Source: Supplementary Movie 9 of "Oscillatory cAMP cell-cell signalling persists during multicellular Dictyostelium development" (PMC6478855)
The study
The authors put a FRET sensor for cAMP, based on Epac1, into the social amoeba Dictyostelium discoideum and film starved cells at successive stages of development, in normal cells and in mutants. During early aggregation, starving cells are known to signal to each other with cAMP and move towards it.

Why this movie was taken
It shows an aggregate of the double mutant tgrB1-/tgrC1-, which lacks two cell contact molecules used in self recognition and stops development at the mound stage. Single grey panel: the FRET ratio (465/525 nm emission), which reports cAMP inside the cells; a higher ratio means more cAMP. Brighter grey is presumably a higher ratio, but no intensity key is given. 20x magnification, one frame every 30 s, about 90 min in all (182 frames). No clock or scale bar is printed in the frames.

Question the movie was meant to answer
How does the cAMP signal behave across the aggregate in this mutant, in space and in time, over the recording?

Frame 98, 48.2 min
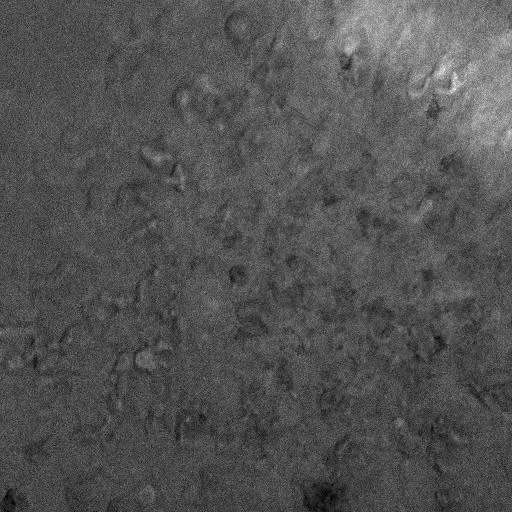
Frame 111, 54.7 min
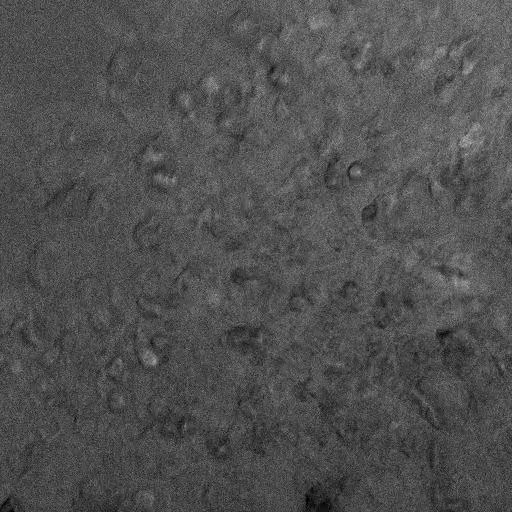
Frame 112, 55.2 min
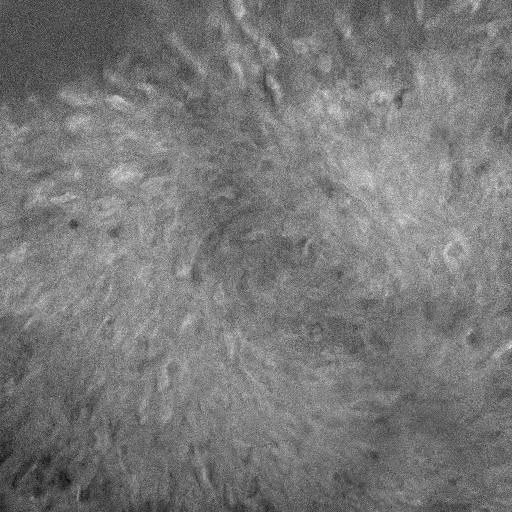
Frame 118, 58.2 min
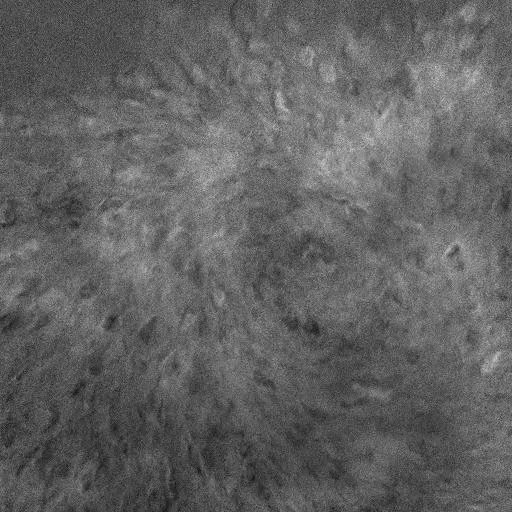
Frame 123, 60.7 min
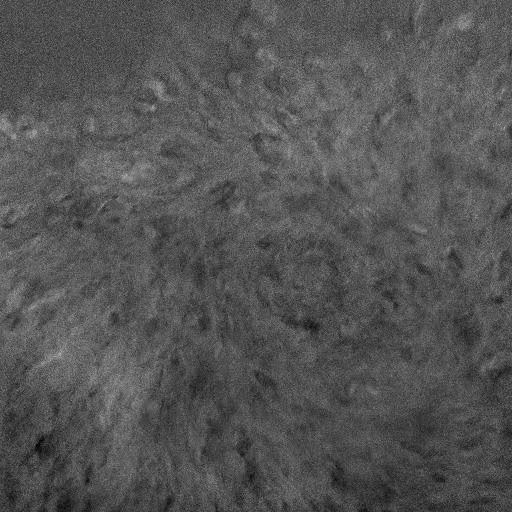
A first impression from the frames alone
A ring of tangentially arranged cells surrounds the core while outer cells point inward. Seen: outer cells point roughly toward the centre, but around the low core the texture curves into a ring or eddy, clearest from about 58 to 62 min and no longer clear at 64.1 min. Known: rotating cell flow is described in wild-type mounds with spiral cAMP waves. Inference: a small vortex may form in a mutant lacking both contact molecules, with inward chemotaxis giving way to circulation near the core. The notes report slight field rotation but not this inner ring. It disappears soon after the waves.

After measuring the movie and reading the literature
One mutant aggregate's core swirls against its waves
At one of two signalling centres filmed in an amoeba mutant lacking two cell-contact proteins, the cell pattern formed a small ring and shifted slowly clockwise for about ten minutes, opposite to the rotating cAMP waves, while cells further out moved inward.

Two limits first. Single cells could not be tracked around the ring, and the event was seen at 1 of 2 spiral cores, in one aggregate.

During aggregation, Dictyostelium cells move up rotating waves of cAMP, and in normal mounds armed spiral waves go with circular cell movement. Does a mutant without TgrB1 and TgrC1, stalled at the mound stage, do this too?

The ring is there. In the second view of Movie 9, dark cells lie on a circle of about 40 px radius around (305,280), within a zone of tangential texture that gives way to weakly radial texture near 170 px. Texture alone would not convince, because other places come close. Motion adds to it: in three blocks from frame 113 to 129 the ring shifted clockwise in six of six sectors, at 1.2 falling to 0.6 px/min. Cells further out moved inward at about 1.1-1.3 px/min. Texture and rotation together pick the same spot in two separate blocks, and no other place repeats.

Waves, meanwhile, turned counter-clockwise, about 18 degrees per frame. Wave brightness leaking into the measurement would give the wrong sign, and clockwise shift continued after the waves ended. Camera pattern and rigid rotation are excluded.

Several results count against a clean vortex. Between 2.4% and 14% of other positions score as high. From frame 130 the sectors disagree. At frames 140-149, rotation remains beside the former ring without tangential texture, as sliding streams would give. I put this shearing-inflow rival at 25% and true circulation at 70%.

Cause is untested. Opposite turning fits cells moving towards oncoming fronts, but the first view's core had strong spiral waves and no consistent swirl, and the motion outlasted the waves. I give the cAMP-driven reading 45%. Onset is lost at the cut between frames 111 and 112.

Other movies do not settle it. Movie 10, same mutant, gave no clear repeat. Movie 5, normal cells, has unresolved candidates in 3 of 7 blocks. There is no valid control.

The paper reports the spiral waves and prints a frame with the ring (Fig. 5c), but the text read does not mention cells circling. Rotation in mounds of other strains is well known; no paper found describes it in this mutant. What is left as new is one brief instance.

Separately, the 55 min rise in Fig. 5d falls on the view change, so that step should not be read as a sudden switch without the raw data.

A test: sparse labelled cells in 3D, mutant and parent, asking whether turning opposes wave handedness at every core.

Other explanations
1. Off-centre or shearing inflow: streams from top and right pass one another and give net circulation. For: uneven displacement fields; tangential speed falls quickly beyond r 50; comparable values at (370-390,270-290); rotation persisting off-centre at frames 140-149 with no ring. Against: six-sector consistency in three blocks, and tangential texture at the same centre in two. 25%.
2. Wave brightness leaking into the cell texture. Against: waves turn counter-clockwise, texture clockwise, and it continues after the waves. 3%.
3. Fixed optical or depth contour. For: the core is low and partly out of focus; some ring features barely move. Against: net clockwise shift in all sectors, no camera pattern. It may sharpen the ring's look. 8% as the whole explanation.
4. Whole-field rotation. Against: 3-4 degrees per 2 min at r 28-45 but about 0.1 at r 90-130 in frames 113-121. 2%.
5. Rotation driven by contact or by the inflow itself, not cAMP. For: it outlasts the waves. Against: TgrB1/TgrC1 are missing, though other adhesion molecules remain. 20%, untested.

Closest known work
Nearest, opened: PMC3783435. Circular cell movement in Ax4 mounds and stationary dhkD- mounds, and the statement that armed spiral cAMP waves in mounds cause rotational movement, citing Siegert and Weijer 1995. Same: circulation with armed spirals. Left as new: one instance in a tgrB1-/tgrC1- core, brief and about 45-50 px in radius, with wave and cell sense measured together.
PMC9623536 (opened): mound cells rotate for 4-6 h; whole mound, mutant not studied.
PMC6345914 (opened): rotating cAMP waves in loose mounds; rotational prestalk movement in slugs; cites Hirose 2015 on TgrB1/TgrC1 head-to-tail alignment; no rotation in this mutant in the passages read.
PMC4404348 (opened): tgrC1- arrests at the loose aggregate; no rotation passage returned.
PMC1300066 (Vasiev and Weijer model): not available. That wild-type cells turn opposite to the spiral is recalled from that group's work; if so, the opposite sense is not new either.
PMC7213982, PMC13710842: abstracts only, chemotaxis-deficient cells.

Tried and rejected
30 s lag displacement: too small against noise, replaced by 2 min. Texture index alone: not decisive. First-view core: sign changes with position, no swirl. Movie 10 patch: same sign throughout but sector-inconsistent, rejected as a repeat. Movie 5 candidates: counter-clockwise in 3 of 7 blocks but at shifting positions, left unresolved. Movie 8: no stable centre; low correlation, so absence is not evidence. Physical speed not given: Fig. 5's scale bar implies about 1.3 um/px, hard to reconcile with 20x and cell size.

